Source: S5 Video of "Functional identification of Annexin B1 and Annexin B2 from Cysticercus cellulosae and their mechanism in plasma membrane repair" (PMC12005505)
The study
The authors study Annexin B1 and Annexin B2 of the parasite. In one part, they put each gene into cultured mouse muscle cells (C2C12), wound the plasma membrane with a laser and follow the entry of a dye, with or without calcium in the medium.

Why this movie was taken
It is the fluorescence view of a C2C12 cell from the group transfected with the Annexin B1 plasmid (pCDNA3.1-His-B1), in medium with calcium; a separate file gives the bright-field view. After transfection, cells were kept three days in differentiation medium to form myotubes. The only signal is the membrane dye FM1-43 (shown green, 1.6 µM in the medium), which glows when it inserts into membranes and can enter through a wound. Annexin itself is not labelled. A 405 nm laser was aimed at a 1–2 µm circle for 40 s; the dashed arrow marks the injury site. 60× objective, one image about every 10 s; the clock (min:s) runs from -00:30 to 06:00, with injury at 0. Scale bar 5 µm.

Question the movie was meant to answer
How does FM dye signal in the cell change, where and when, after a laser injury in a cell expressing Annexin B1?

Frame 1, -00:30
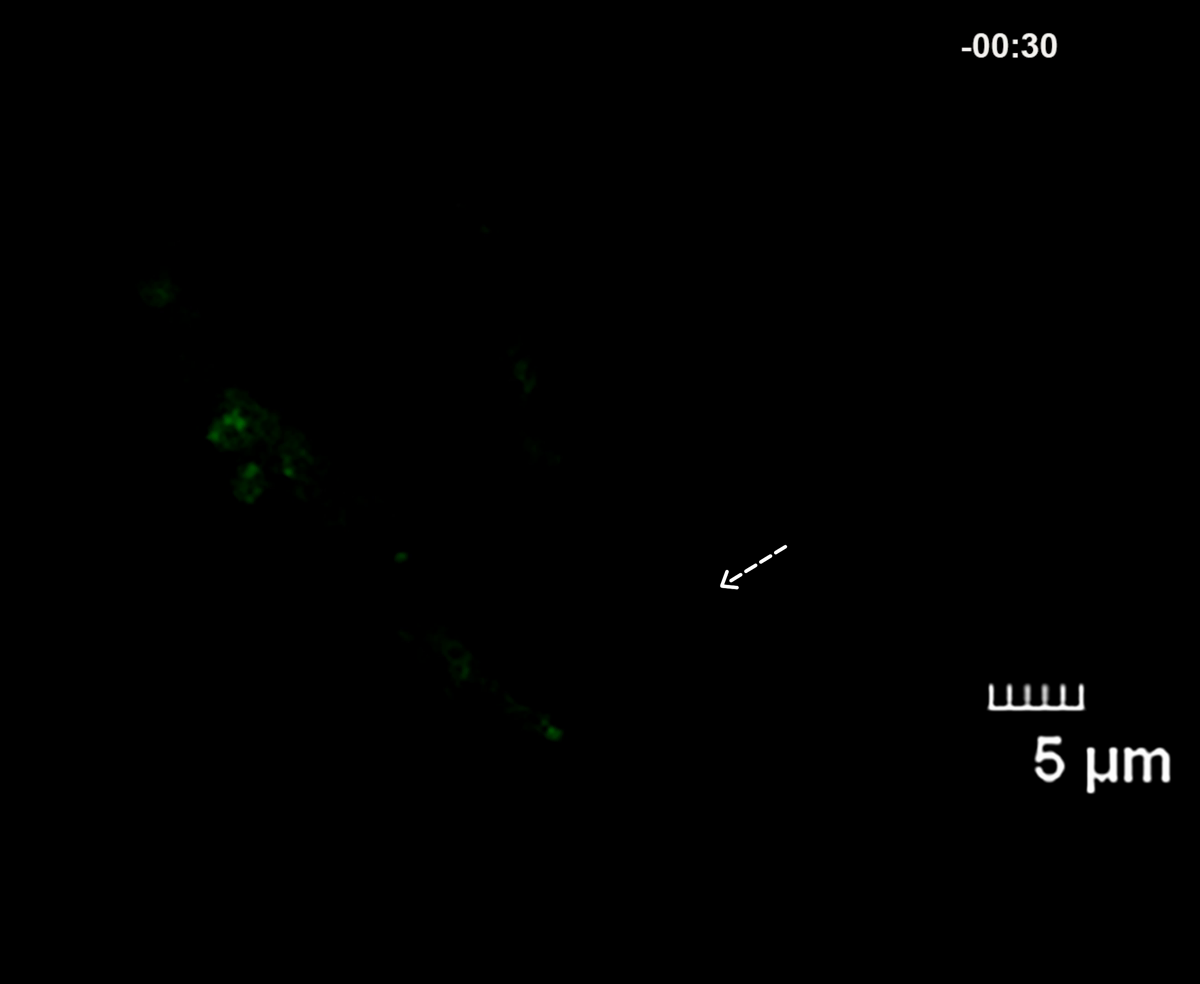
A muscle cell's plasma membrane keeps calcium near 100 nM inside against millimolar levels outside. Once it tears, calcium rushes in and, in human muscle cells, annexins bind acidic phospholipids at the wound and some build up in a dense cap of membrane material while vesicles and membrane remodelling close the gap (PMC8877144). This C2C12 cell comes from the group given the parasite's Annexin B1 gene. FM1-43 is almost dark in water, glows in lipid and crosses intact membrane poorly, so an open wound lets it reach internal membranes and brightens them, more so when repair fails (PMC7432481). Annexin B1 itself is unlabelled, so its action can only be inferred.

The laser is aimed at the outer rim of a large clear bleb that the cell already carries: the bright-field view shows a smooth bulge more than 10 µm tall with no granules inside it. The dark zone around the target is this bleb, which has little internal membrane for FM1-43 to light even if dye got in. The bleb's own outer membrane, although bathed in dye, is not visible either, so only strong staining shows.

FM1-43 marks a few granular clusters about 11–33 µm from the target, all lying in the organelle-rich cytoplasm of this cell or along its edge. They are probably endosomes loaded by normal membrane turnover, though surface folds remain possible. This is the baseline for later entry.

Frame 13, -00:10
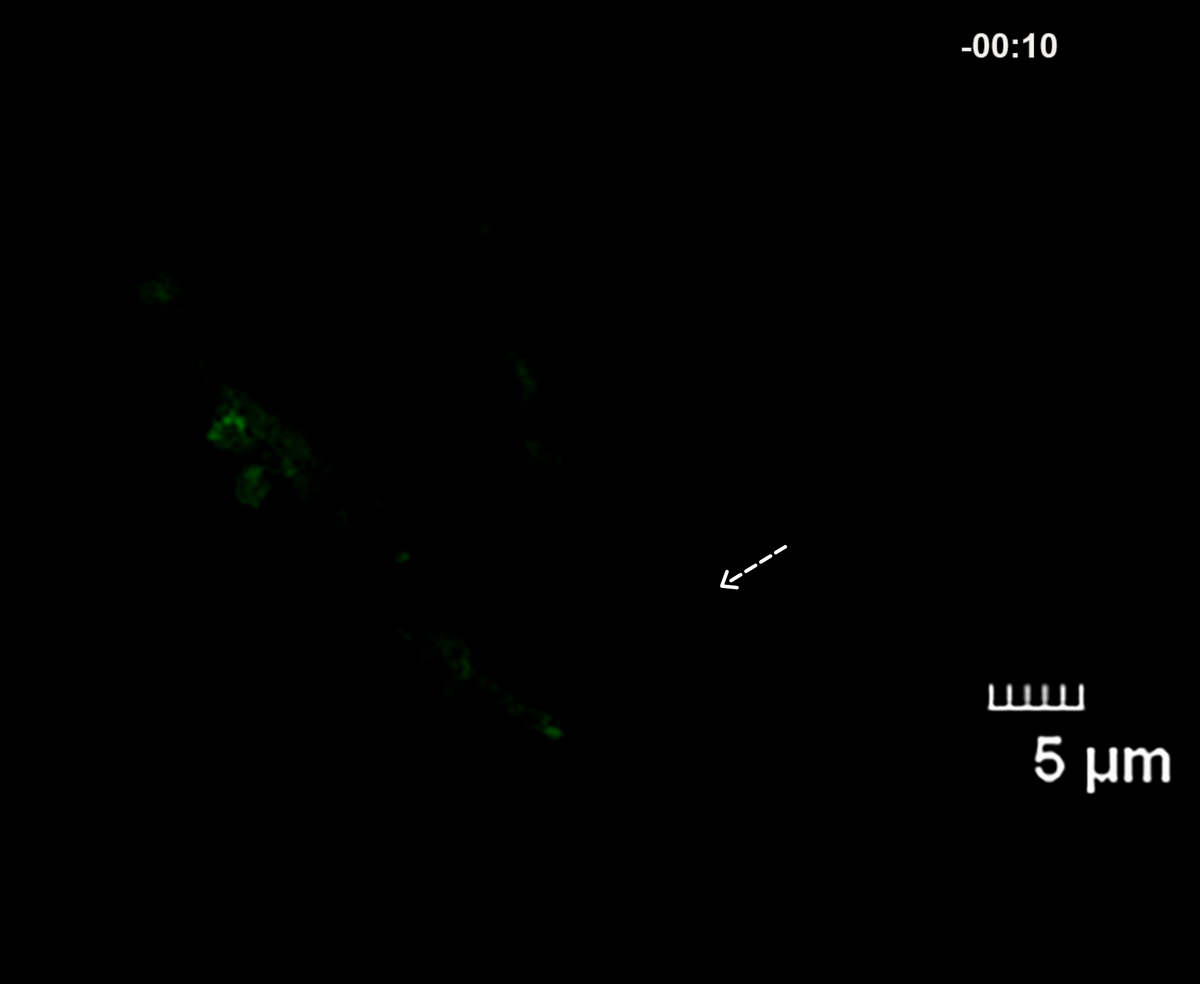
The muscle cell takes up FM1-43 slowly before any injury: over 20 s the signal of the stained membranes rises by about a tenth, step by step, with no jump. The unwounded ordinary, calcium-free and Annexin B2 cells of the same study rise by a similar 15–25% in this interval, so this is probably background loading by endocytosis or slow partitioning of dye, not a leak peculiar to this cell.

None of the clusters visibly travels, which fits compartments held in place in the granular cytoplasm, but also surface folds. The bright-field view shows the bleb smooth and unchanged, with an unbroken rim at the target and contents optically distinct from the medium, so the membrane there looks intact.

The baseline is therefore a slow climb, not a flat line. Wound entry would have to show as a rise faster than this background. It should appear first in the cytoplasm at the base of the bleb, the nearest place with enough membrane to glow; the clear bleb itself should stay dark.

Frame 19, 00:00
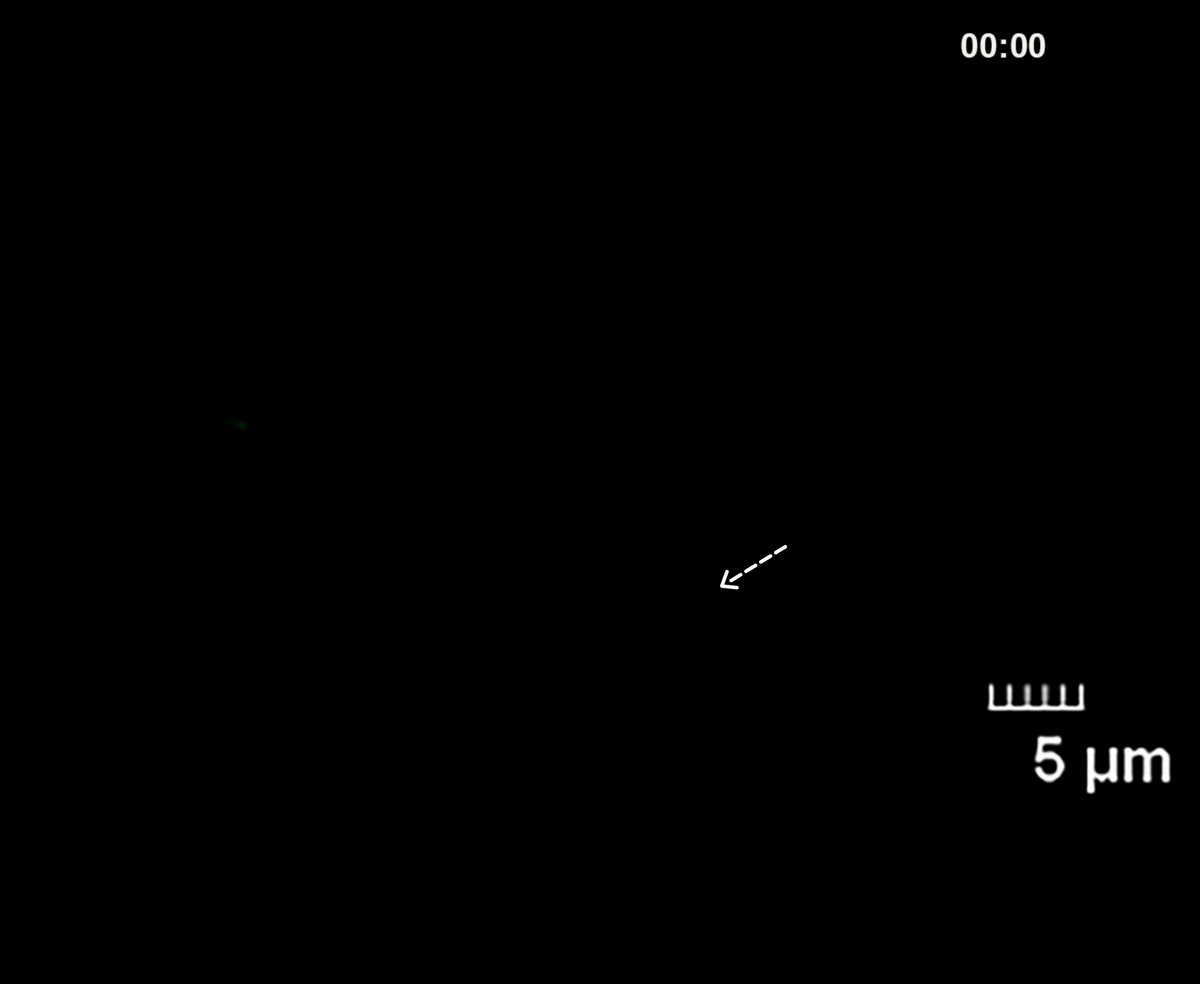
The laser has damaged the cell by this frame: in the bright-field view the smooth rim of the bleb now carries a rough spot at the target, and the bleb has shrunk, its edge beside the cell's thin process drawing in by about 1 µm. The shading that set its contents apart from the medium drops by roughly 40%. A torn membrane that lets pressure and cytoplasm escape would do all three. The cell body next to the bleb is carried along by about 1.2 µm, while the nucleus moves only about 0.2 µm.

FM1-43 shows no entry yet. Its signal instead falls by about 99% in every cluster, 11 to more than 30 µm from the target, leaving a trace of the brightest one. The cell stays sharp in the bright-field view, so a large focus jump is unlikely. A change in detection is also unlikely to be the whole cause: the calcium-free cell of the same study loses signal near its wound at this moment, while a neighbour about 40 µm away does not. Bleaching by stray laser light during the 40 s exposure is probably the better explanation, though nothing here measures it.

The dye clock therefore restarts near zero. Later signal could be fresh dye binding old membranes or dye entering through the wound, and early faint entry could be missed.

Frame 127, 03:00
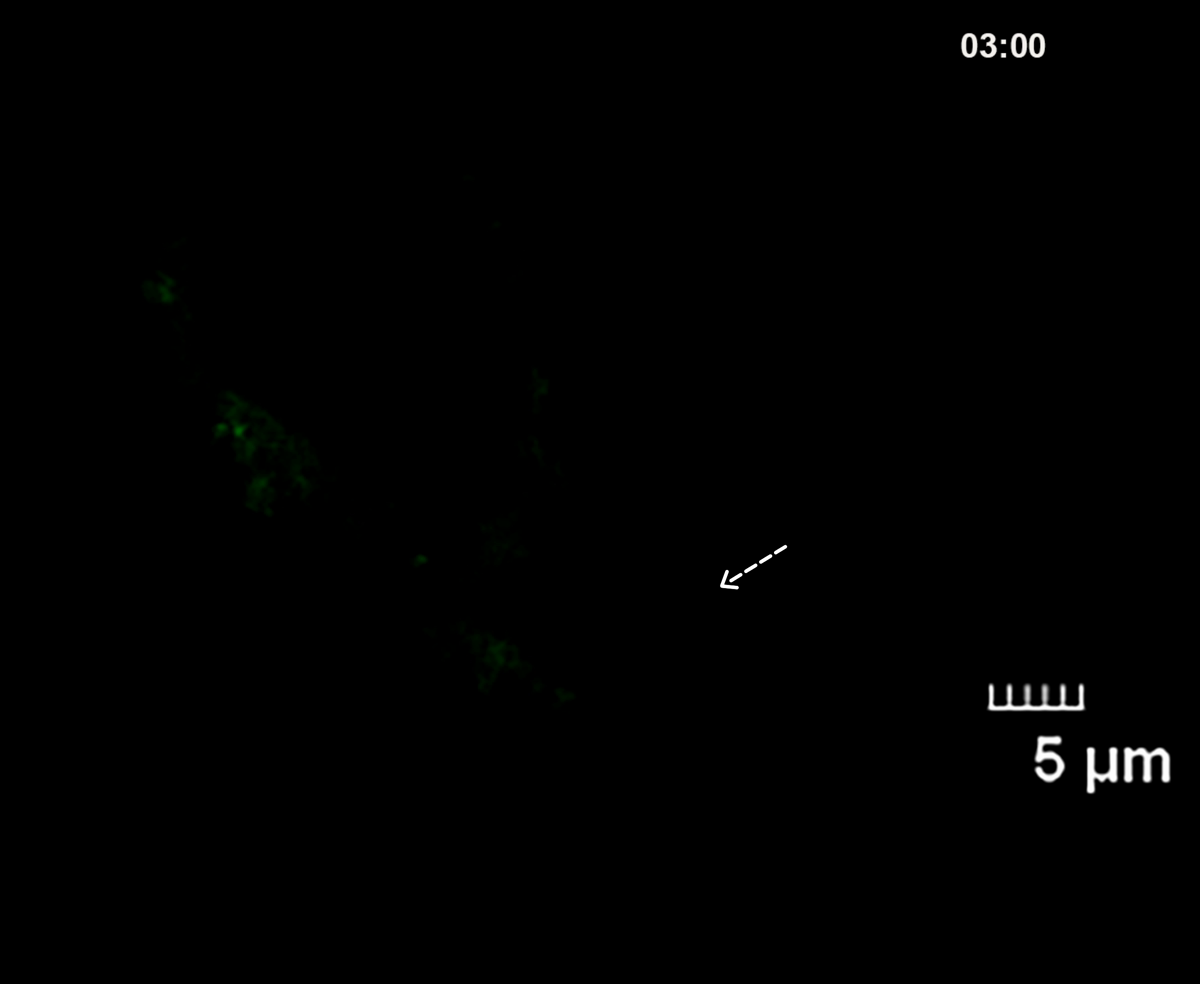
The wounded bleb keeps losing its optical difference from the medium: in the bright-field view the remaining shading falls to about 40% of its pre-injury value by 1:00 and below 20% by 3:00, with little further change of shape. Contents mixing with medium through an open wound would do this, as could mixing with the cell body or flattening. The rough bulge at the target, about 2 µm across, persists; it could be a repair cap or simply damaged membrane.

FM1-43 returns slowly to the cell's internal membranes from about 0:50. The large cluster about 25 µm away shows first, then the far edge and the membranes by the bleb, and a patch about 11 µm from the target, in cytoplasm at the base of the bleb, appears after about 2:10 where none was stained before. By 3:00 the total is about 70% of its value just before injury. The membranes by the bleb reappear 1–2 µm from their old places, because the cell deformed when the bleb shrank.

No front spreads from the wound, and the order partly reflects which cluster first passes detection. The dark target says little, because the bleb holds almost no membrane to stain. Dye refilling bleached membranes and dye entering through the wound would both give this rise, so it says nothing yet about Annexin B1.

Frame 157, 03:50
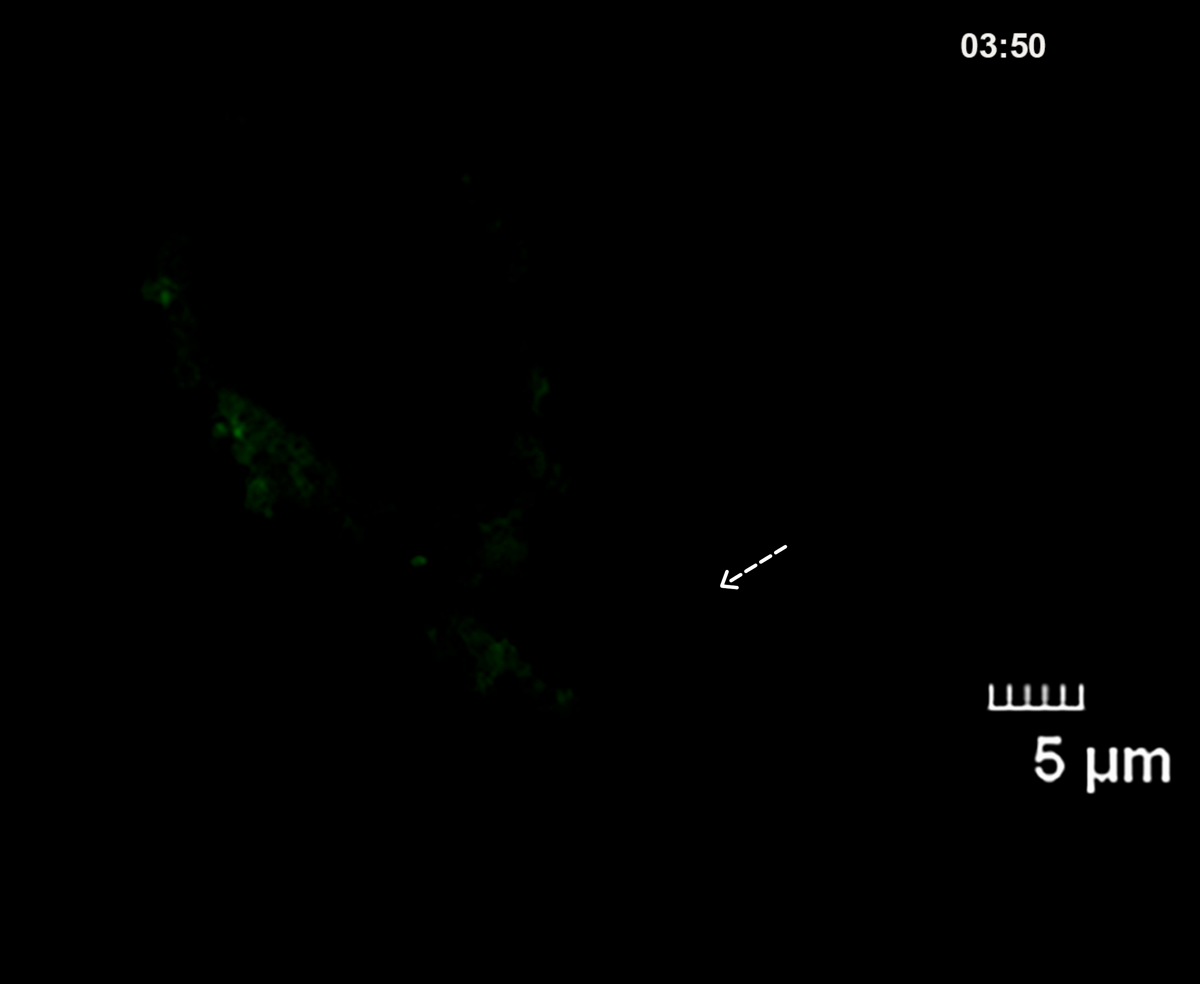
The muscle cell's internal membranes now hold more FM1-43 than before injury: total signal passes its pre-injury level at about 3:30 and is roughly a quarter above it by 3:50. Refilling of bleached membranes alone no longer explains this, so dye is reaching more membrane than at baseline, through the wound, by endocytosis or by slow leak.

The patch at the base of the bleb, unstained before injury, roughly triples over these 50 s, while the largest cluster about 25 µm away gains about 60%. The far edge strand gains even more in proportion from almost nothing, and partly ring-like profiles appear in it, perhaps stained vesicles. There is thus no simple gradient from the wound, but the nearest organelle-rich cytoplasm is clearly taking up dye. The bleb stays dark because it is clear of organelles, so its darkness is no evidence of sealing.

The bright-field texture stays sharp, so slow refocusing is a weaker explanation for the shared rise, though small focus drift is not excluded. The rise is slow and steady, with no step that would mark a seal closing, so Annexin B1 cannot be credited or ruled out.

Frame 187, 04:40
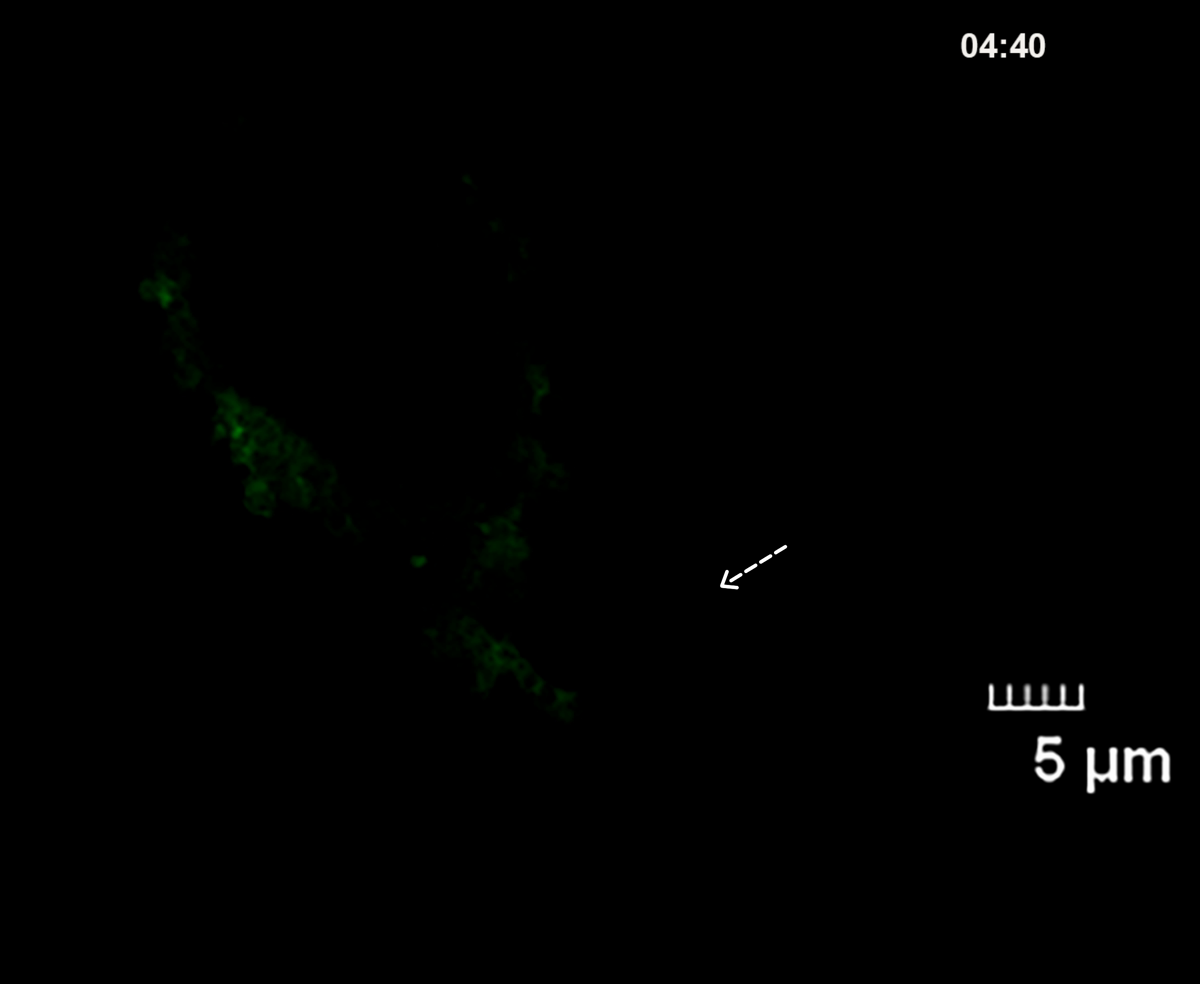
The muscle cell goes on loading FM1-43 into its cytoplasmic membranes at a steady pace: total signal grows by about half over these 50 s, with no slowing that would mark a seal. The patch at the base of the wounded bleb doubles again, and the largest cluster gains about a third. The bleb stays dark to 4:40, as expected for a clear bulge without organelles.

The largest cluster now resolves into a mesh around dark holes, and ring-like strands link it toward its neighbour, as packed vesicles with unstained interiors might look. One compact spot has stopped brightening since about 3:50 while the meshes climb. A membrane already filled with dye would do this, and it favours dye loading over refocusing.

The stained membranes surround a dark area that contains the nucleus: the bright-field view shows a nucleus about 12 µm across there, with a belt of granular cytoplasm around it that is still mostly unstained. Dye is therefore spreading through part of the organelle-rich cytoplasm and has not reached all of it. This could be slow entry through the wound or continued endocytosis. The optical difference between bleb and medium has almost gone and changes little now, which could mean a closed wound or contents already equilibrated.

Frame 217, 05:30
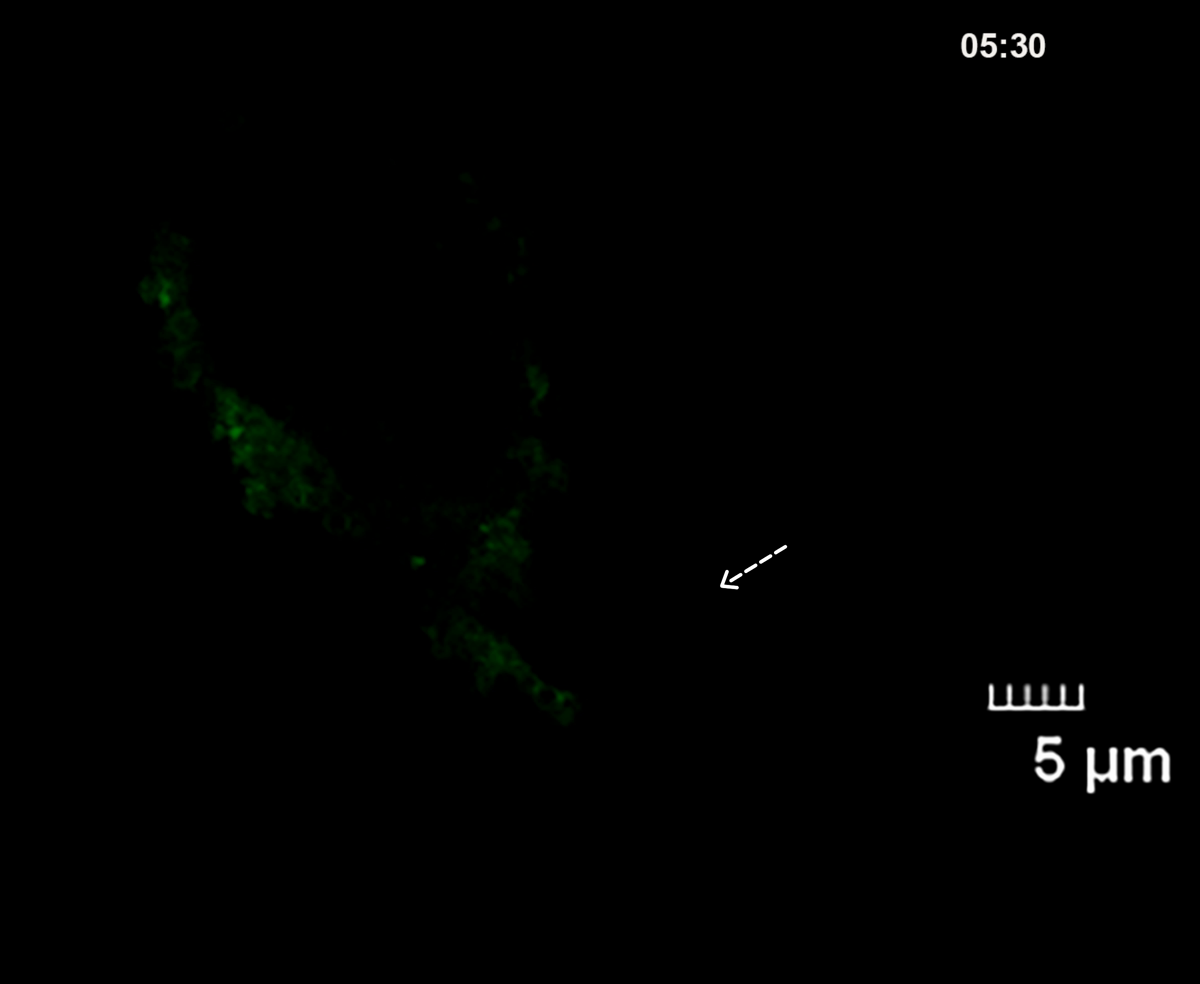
The muscle cell is still gaining FM1-43, and not just a little: total signal rises by about another third from 4:40 to 5:30, as fast as before. The patch at the base of the bleb gains about 60% and the largest cluster about 20%, so older, brighter membranes slow down while newly reached ones catch up. The rise has no jump, and nothing here marks a moment of opening or resealing.

Several hollow profiles about 1–1.5 µm across stand out, one in the far strand, one beside the largest cluster and one at the tip of the membranes nearest the target. Dye in the rim but not the core fits swollen endosomes or vacuoles, though folded membrane cut in cross-section could look the same. The compact spot again barely changes, as a membrane already filled with dye would.

A faint strand becomes more continuous in the cytoplasm between the nucleus and the bleb, linking the large cluster toward the patch at the bleb's base, while the nuclear interior stays dark. Dye is thus still spreading among cytoplasmic membranes. The bright-field view shows the rough bulge at the target unchanged, with no sign that the bleb swells or collapses further.

